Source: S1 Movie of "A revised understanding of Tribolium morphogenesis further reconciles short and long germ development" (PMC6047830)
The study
The author uses live imaging, cell tracking and photoconversion labelling in Tribolium embryos to ask which cells form the embryo proper and which form the extraembryonic amnion. The germband is the condensed, layered embryo; its layer nearest the egg surface here has traditionally been called amnion. A further extraembryonic layer, the serosa, encloses embryo and yolk.

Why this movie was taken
It is the untracked recording on which later tracking movies are based. The embryo transiently expresses H2B-venus, a histone marker labelling all nuclei (green); no other treatment is described. Single panel, maximum intensity projection of one egg hemisphere, so serosa nuclei overlie the germband. Anterior is left; the ventral side of the egg is at the bottom. Filming covers the central germband from serosa window closure until after thoracic segment formation. The printed clock runs from 00hr 00min to 11hr 10min (135 frames, about 5 min apart). No scale bar is visible.

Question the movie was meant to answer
How do the germband and its nuclei behave, in position, arrangement and appearance, during this period?

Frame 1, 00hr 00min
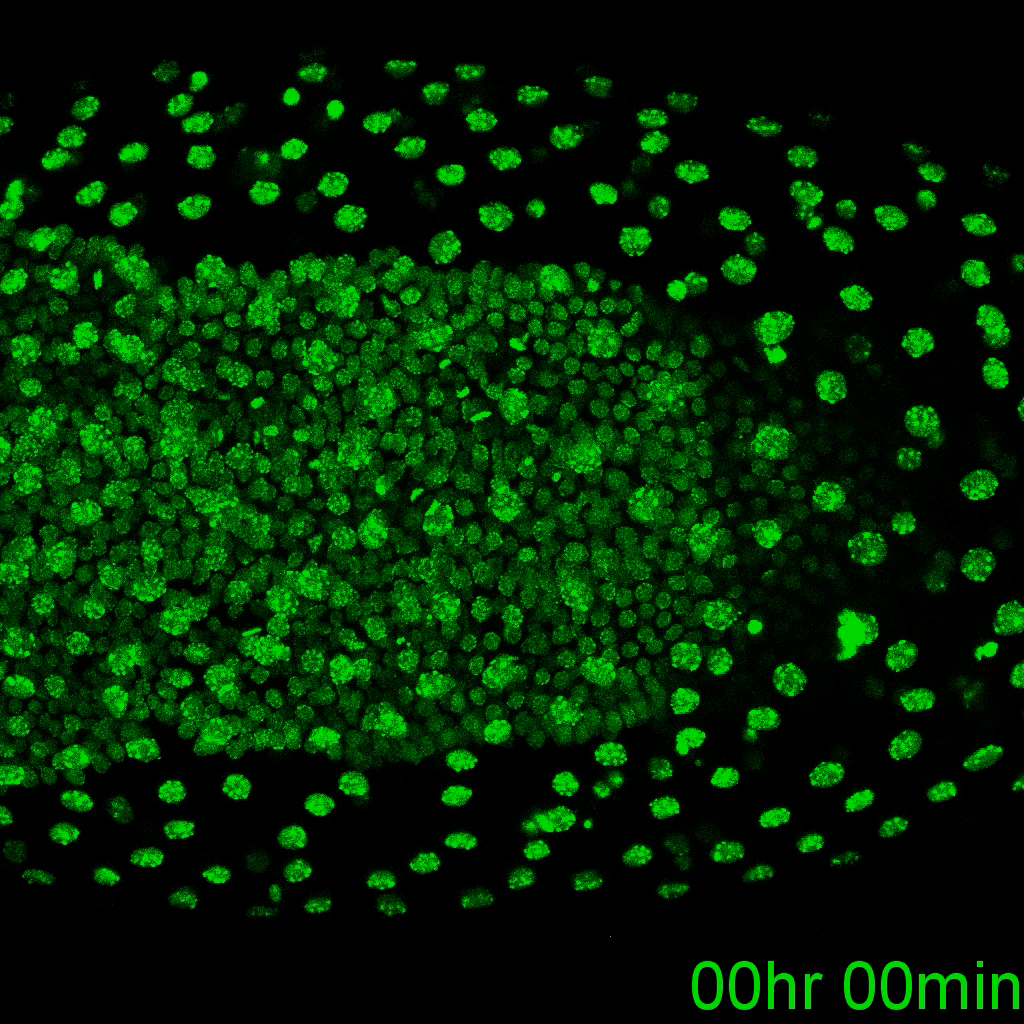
The *Tribolium* egg has just sealed its embryo beneath the serosa, and the germband now lies as a compact multilayered strip of cells against the yolk. H2B-venus marks chromatin in every cell, so nuclear size, spacing and mitotic state identify the tissues. The serosa is a thin squamous epithelium; its large, speckled, widely spaced nuclei surround the germband and also overlie it in this projection. Their size fits the polyploidy known from other work, where serosa cells stop dividing and endoreplicate. The germband nuclei are small and tightly packed, and scattered bright bars among them look like metaphase plates, so this tissue is still proliferating. Other compact bright bodies could be dying cells or debris.

Beneath the serosa, the germband has a layer facing the egg surface, traditionally called amnion, and a deeper layer facing the yolk. In other work, germbands narrow and lengthen by cell intercalation while segments are added from the posterior. The recording tests whether the surface layer stays in place as a thin amnion or whether its cells move into the embryo proper.

At present the germband is broad, with fairly sharp lateral margins and no visible segments. Its posterior nuclei fade, probably because that end curves deeper into the yolk.

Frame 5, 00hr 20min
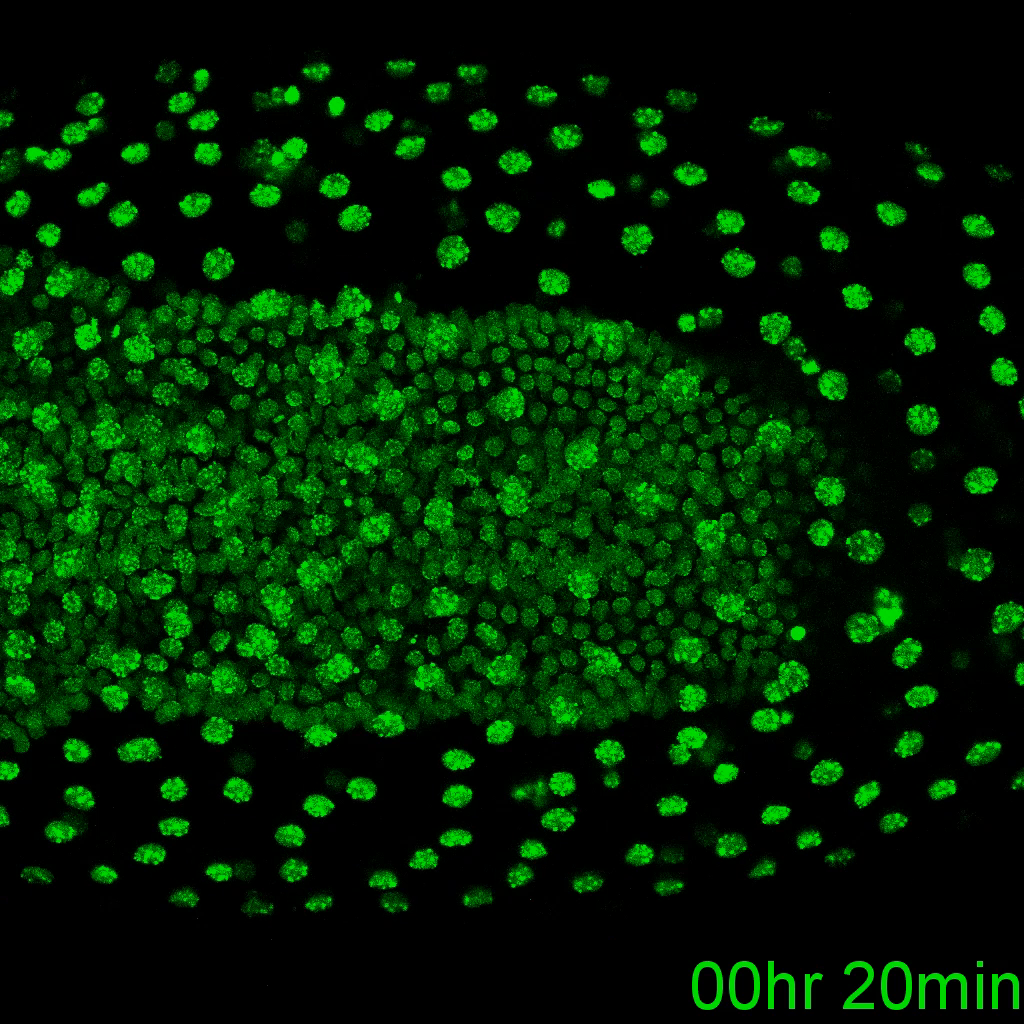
The germband pulses and then narrows beneath a serosa that largely stays put, as expected if its cells are converging toward the midline. It first broadens by roughly a tenth at 5 min; both lateral margins then move inward and leave the mid-germband about a seventh narrower at 20 min than at the start. Several serosa nuclei that overlapped one margin now lie clear of it, though they have hardly moved, so the germband is sliding under the serosa rather than being carried by it.

Surface nuclei near the dorsal margin move ventrally farther than those nearer the midline and crowd together, so the flank is being compressed toward an edge rather than shifted as a block.

The posterior tip draws back at 10–15 min and re-advances by 20 min, when small, evenly spaced nuclei reach farther back than at first. Much of this apparent extension is probably dim, deep nuclei, already visible behind the bright tip at the start, rising into better view. Inward folding of the margins could likewise contribute to the narrowing; neighbour exchange is not shown, so intercalation remains an inference.

Metaphase plates appear at scattered sites and disappear within a few frames, consistent with asynchronous division. Division alone would not explain why the tissue narrows. No segments are visible yet.

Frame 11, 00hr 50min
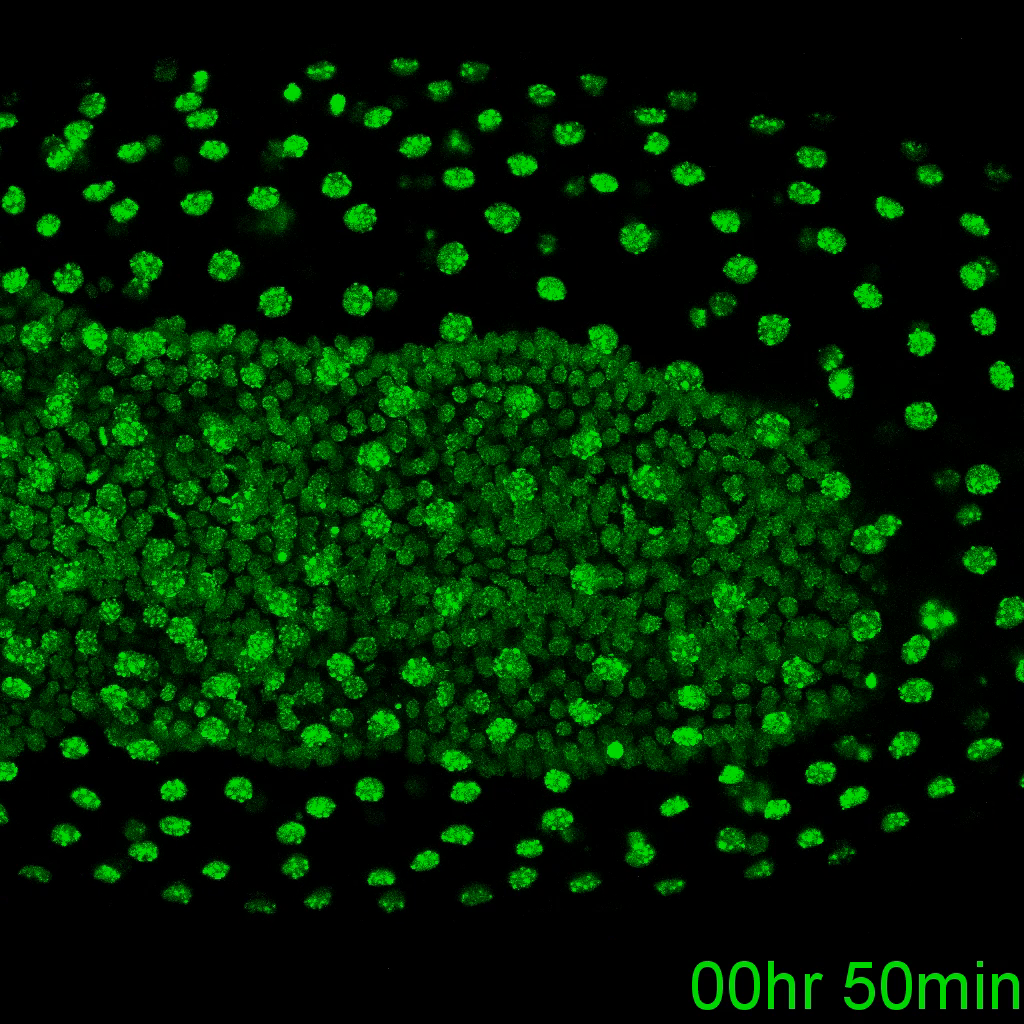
The germband keeps pulsing, and each contraction leaves it narrow, so a real narrowing underlies the pulses. Between 20 and 30 min it broadens again, mainly on the ventral side, nearly to its width at the start; by 45–50 min it is back to about its 20 min width, still roughly a seventh below the starting value. A single broad or narrow frame says little, but the repeated return supports convergence or folding at the edges.

Surface cells spread at the same time. In the author's tracks of this recording (S2 Movie), a patch of surface nuclei nearer the midline covers about a third more area than at 20 min, while tracked flank nuclei still in the surface layer drop from about 91 to 78 as some pass out of it at the dorsal edge. The flank is therefore starting to turn under its own edge.

The posterior tip wavers as the band widens, then ends slightly beyond its 20 min position, beneath serosa nuclei that had lain clear of it. A compact bright body behind the tip moves back and forth similarly, while the serosa stays almost still. Rhythmic yolk or germband contraction could cause this, though tilting in depth could contribute.

The whole band also ends nearer the ventral side, uncovering serosa nuclei along its dorsal margin. Metaphase plates cluster for several frames in its central region, suggesting locally coordinated division. No segments are visible.

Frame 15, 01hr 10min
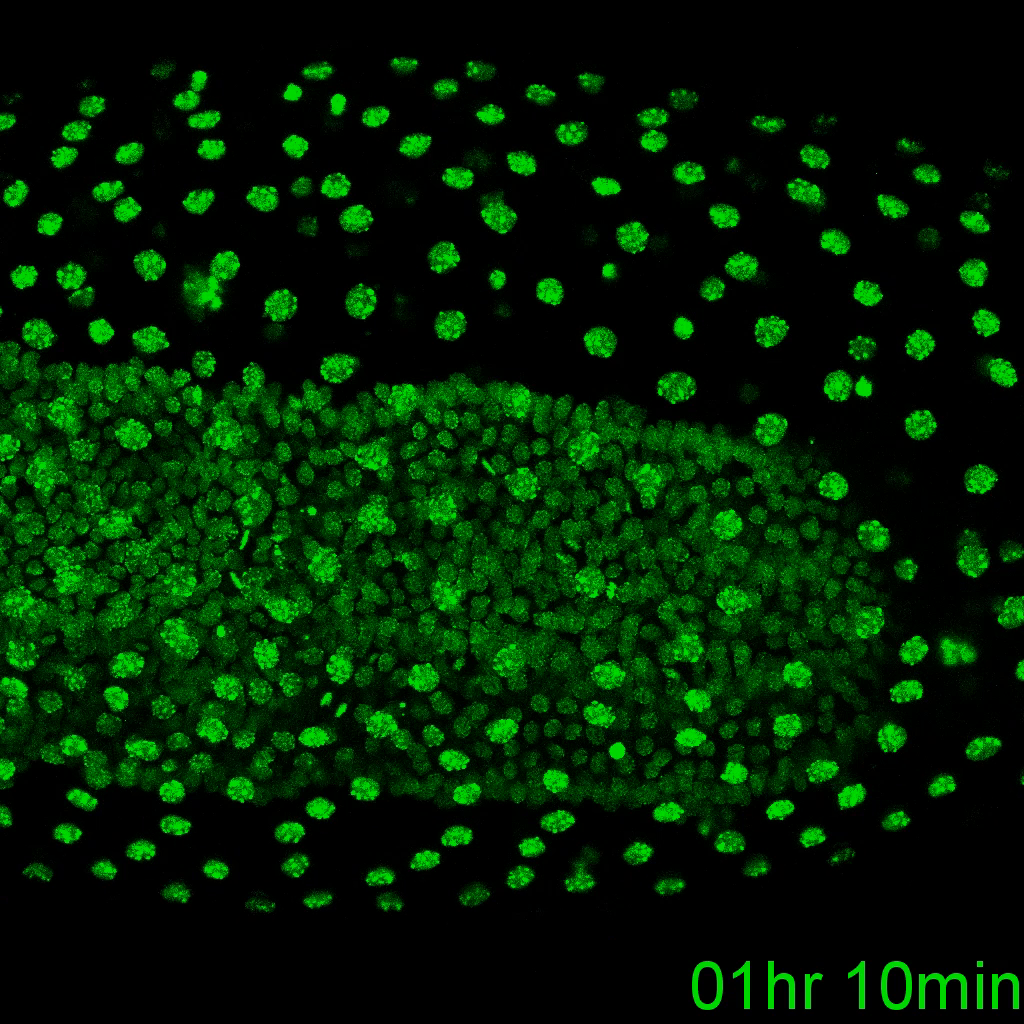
The germband goes through another pulse while drifting farther toward the ventral side of the egg. The ventral margin shifts first, broadening the band by 60 min as its posterior tip draws back. The dorsal margin then follows, the width returns to slightly below its 50 min value, and the tip re-advances to about where it began. This repeat supports a real mechanical cycle, probably from yolk or germband contraction.

Surface cells of the dorsal flank are being lost at the edge during this cycle. Tracked flank nuclei still in the surface layer fall from about 78 to 58 (S2 Movie, same recording). Tracked surface nuclei also drift toward the anterior while the tip does not, so the stretch of tissue behind them lengthens even though the tip gains little; elongation and unrolling from the rear of the egg would both do this.

The serosa barely moves. Its nuclei along the dorsal margin are uncovered as others become overlapped ventrally, so the germband is sliding or rolling beneath it.

Germband cells keep dividing. One metaphase plate near the ventral side gives way to two parallel bars within 5 min, consistent with anaphase, while new plates appear nearer the midline. Along the ventral flank, small nuclei now stand apart against a dim background, perhaps a thin surface layer with few cells beneath. Segments are still not evident.

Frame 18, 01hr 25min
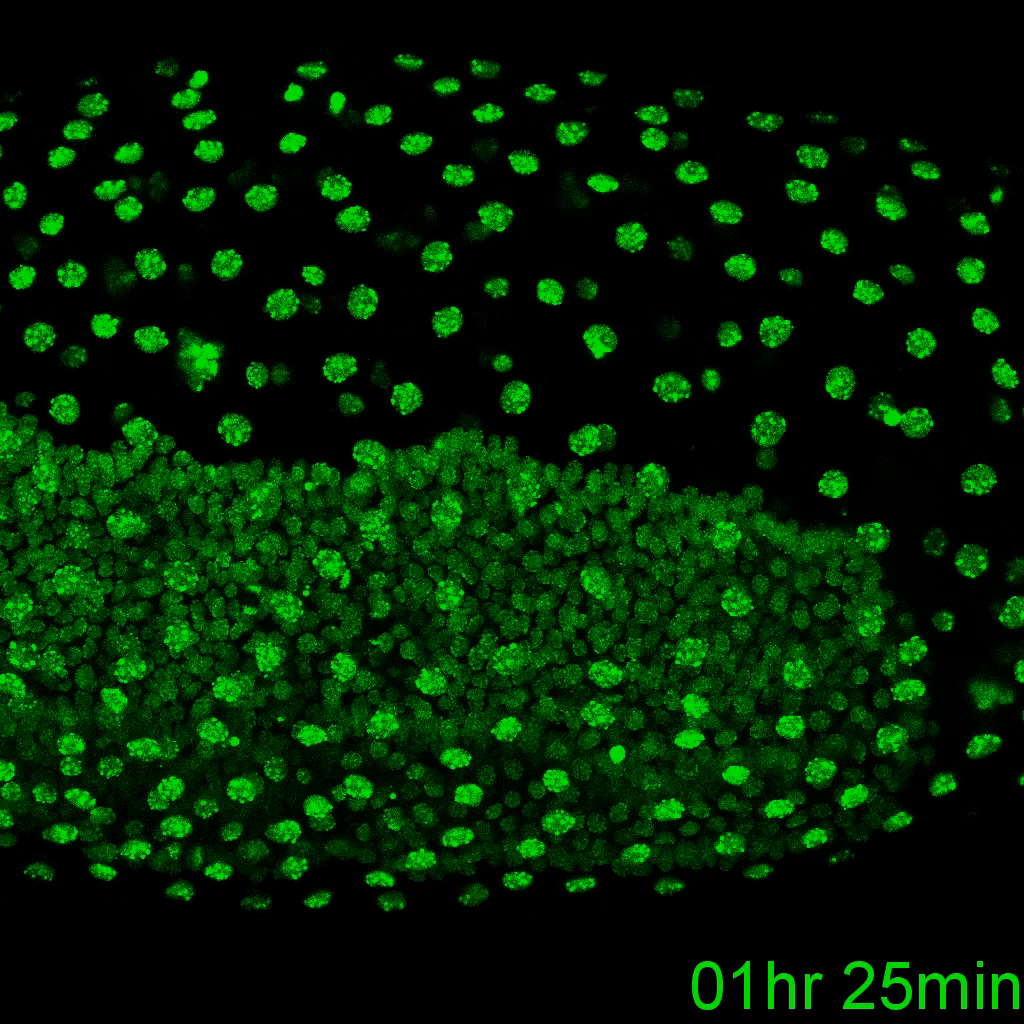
The germband is now rotating around the egg toward the ventral side, probably together with the underlying yolk. Both lateral margins move steadily the same way, by nearly a fifth of the band's width in 15 minutes, while that width barely changes. Surface nuclei inside the band travel about as far as the margins. A bright cluster lying off the dorsal margin, probably yolk-associated nuclei or debris, keeps pace with the germband, as do several smaller bodies. The serosa stays almost still, so more of its nuclei are uncovered dorsally and overlapped ventrally. This favours yolk and embryo turning together inside the serosa over the germband crawling alone. Germband rotation inside a stationary serosa has also been recorded in other Tribolium embryos (PMC13569860).

The rotating sheet is not rigid at its dorsal edge. In tracks of this recording, the nucleus that had been outermost on the flank now lies beneath its neighbours (S3 Movie), and tracked flank nuclei left in the surface layer fall from about 58 to 47 (S2 Movie), so cells are passing around the edge into the deeper layer during the roll.

The posterior tip also moves slightly backward, without a clear recoil this time, though rotation could bring more of it into view. The dorsal flank shows densely packed nuclei, whereas the sparse small nuclei span a wider ventral zone, consistent with more of a thin surface layer there. Scattered metaphase plates show continuing division. The band remains narrower than at the start, and there is no segmentation.

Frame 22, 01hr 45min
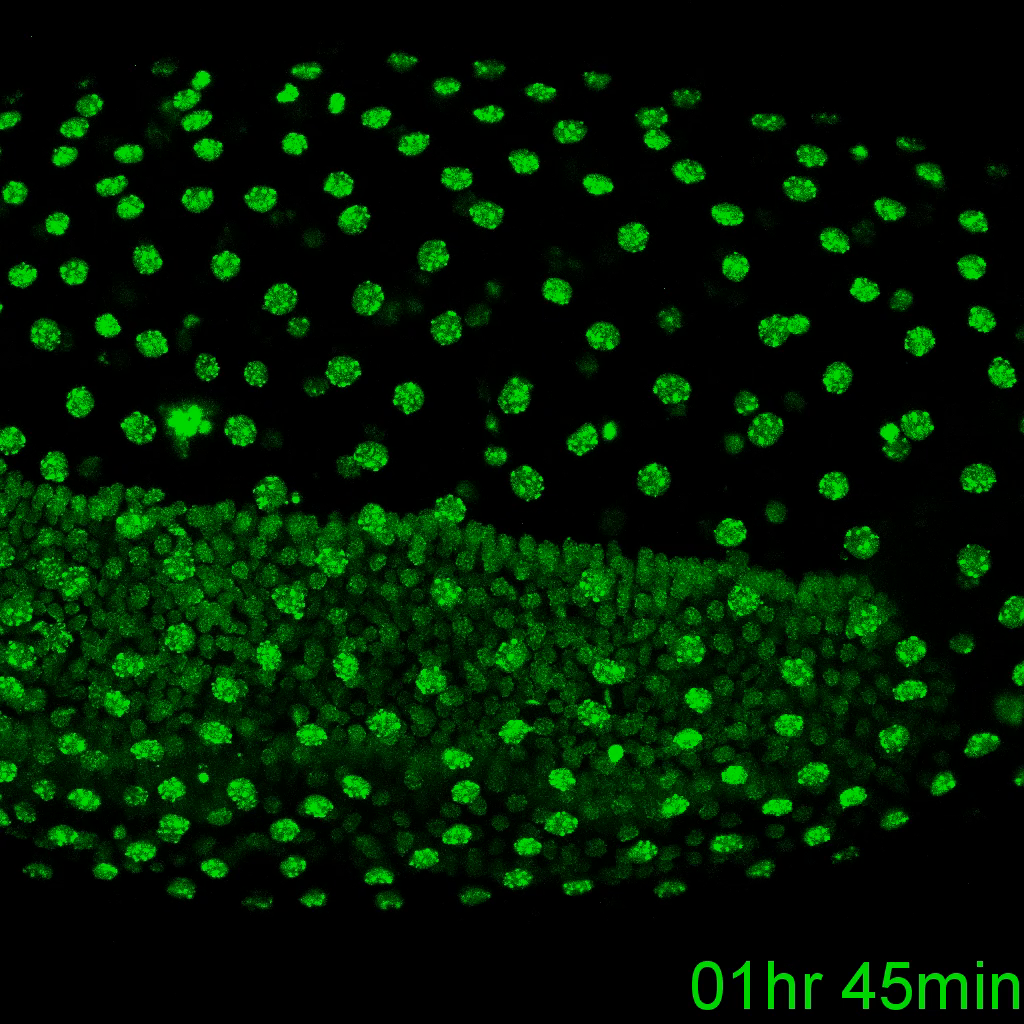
The germband keeps rolling toward the ventral side, but it no longer behaves as a wholly rigid sheet. The bright body off its dorsal margin travels with it for about 10 minutes, then nearly stops. The dorsal margin keeps moving, most clearly in the mid-to-posterior band, where an earlier bulge flattens into a straight edge. Yolk and embryo probably turned together first, after which the margin contracted, folded or converged locally. The visible band is narrower, but its ventral side now reaches the egg's edge and may continue out of view, so this does not establish true narrowing.

Along the dorsal margin, germband nuclei now form a comb-like row, elongated across the edge. This fits a columnar epithelium seen partly side-on where the surface layer folds into the deeper one. Tracks of this recording support the fold: the nuclei formerly outermost on the flank now lie stacked at this edge, under those that had been nearer the midline (S3 Movie). Just inside, rounder, more widely spaced nuclei are surface cells that have spread apart; tracked ones have been visible since the start and now sit about a third farther from their nearest neighbours (S2 Movie).

The posterior tip draws back slightly and re-advances, and scattered metaphase plates continue to appear. No segments are visible.

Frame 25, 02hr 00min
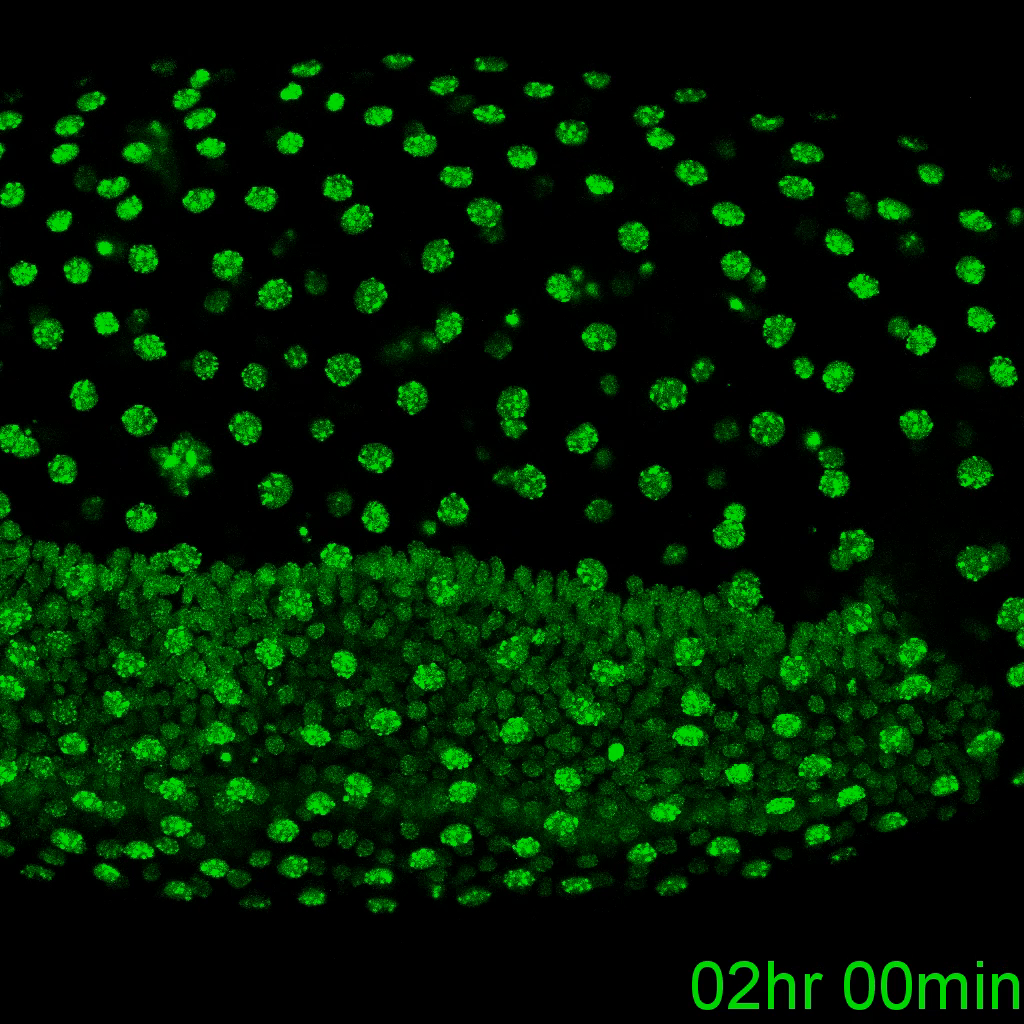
The germband's posterior end is extending again while the whole embryo keeps rolling ventrally under a nearly stationary serosa. Evenly spaced nuclei at the tip reach farther back, mostly by 01hr 55min, and hold there at 2 h, passing beneath serosa nuclei that had been clear. Just in front of this end, the dorsal margin develops a notch, setting off a posterior lobe. Tracked surface nuclei ahead of the notch hold their place along the axis (S2 Movie, same recording), so the extension is local to the rear. The lobe may mark the posterior growth region or a curved, folded end turning into view; growth and rotation cannot be separated there.

The dorsal margin shifts most anteriorly, and the bright body beside it now moves ventrally too. Its renewed motion, with a brief backward swing that reverses by 2 h, suggests yolk and embryo are again being displaced together. The body also loosens into separate lobes, favouring a cell cluster or degenerating material over a single nucleus.

Rounded, spaced surface nuclei remain visible over the denser cells inside the dorsal margin. Segments are still not evident.

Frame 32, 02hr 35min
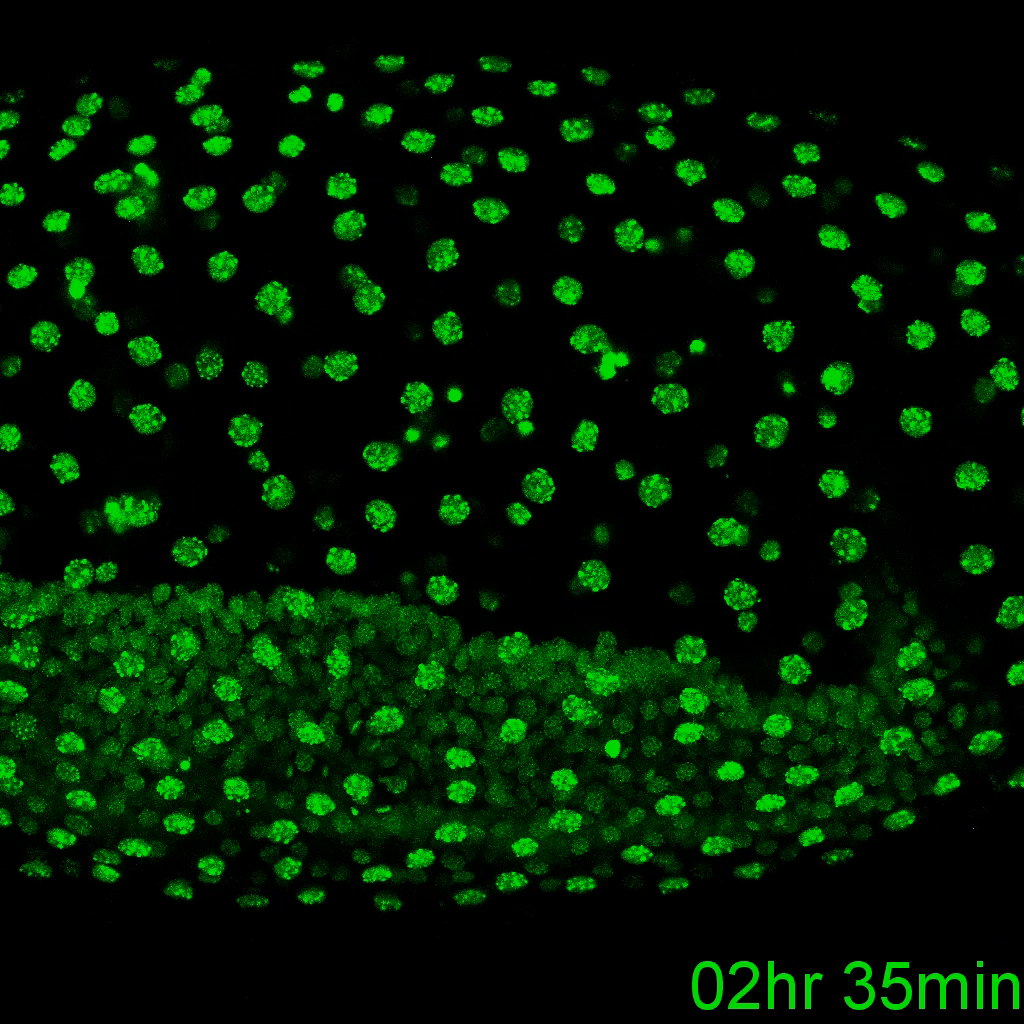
The germband's dorsal flank is pulling toward the ventral side faster than the yolk turns, so rolling alone no longer explains its movement. The bright body beside it moves ventrally and anteriorly until about 02hr 10min, then almost stops. The mid-posterior margin continues to shift, and both move again by 02hr 35min, along with smaller yolk-associated bodies.

The densely packed zone narrows by roughly a fifth to a quarter in this region, since its dorsal edge moves much farther than its ventral limit. Surface nuclei just inside the edge move less than half as far as that edge, and tracked flank nuclei left in the surface layer fall from about 39 to 28 (S2 Movie, same recording). The margin is therefore retreating at least partly because its cells turn under into the deeper layer, although curvature at the ventral horizon could add to the narrowing.

Along this edge, the comb of elongated nuclei gives way to a crowded rim of rounder ones, most clearly after 02hr 25min, as expected where a columnar edge curls under, though cell rounding is possible. A step now interrupts the margin midway along the band; one step is not evidence of segmentation.

Behind the notch, loosely spaced posterior nuclei remain farther dorsal as the margin ahead retreats, setting off the posterior lobe more strongly.

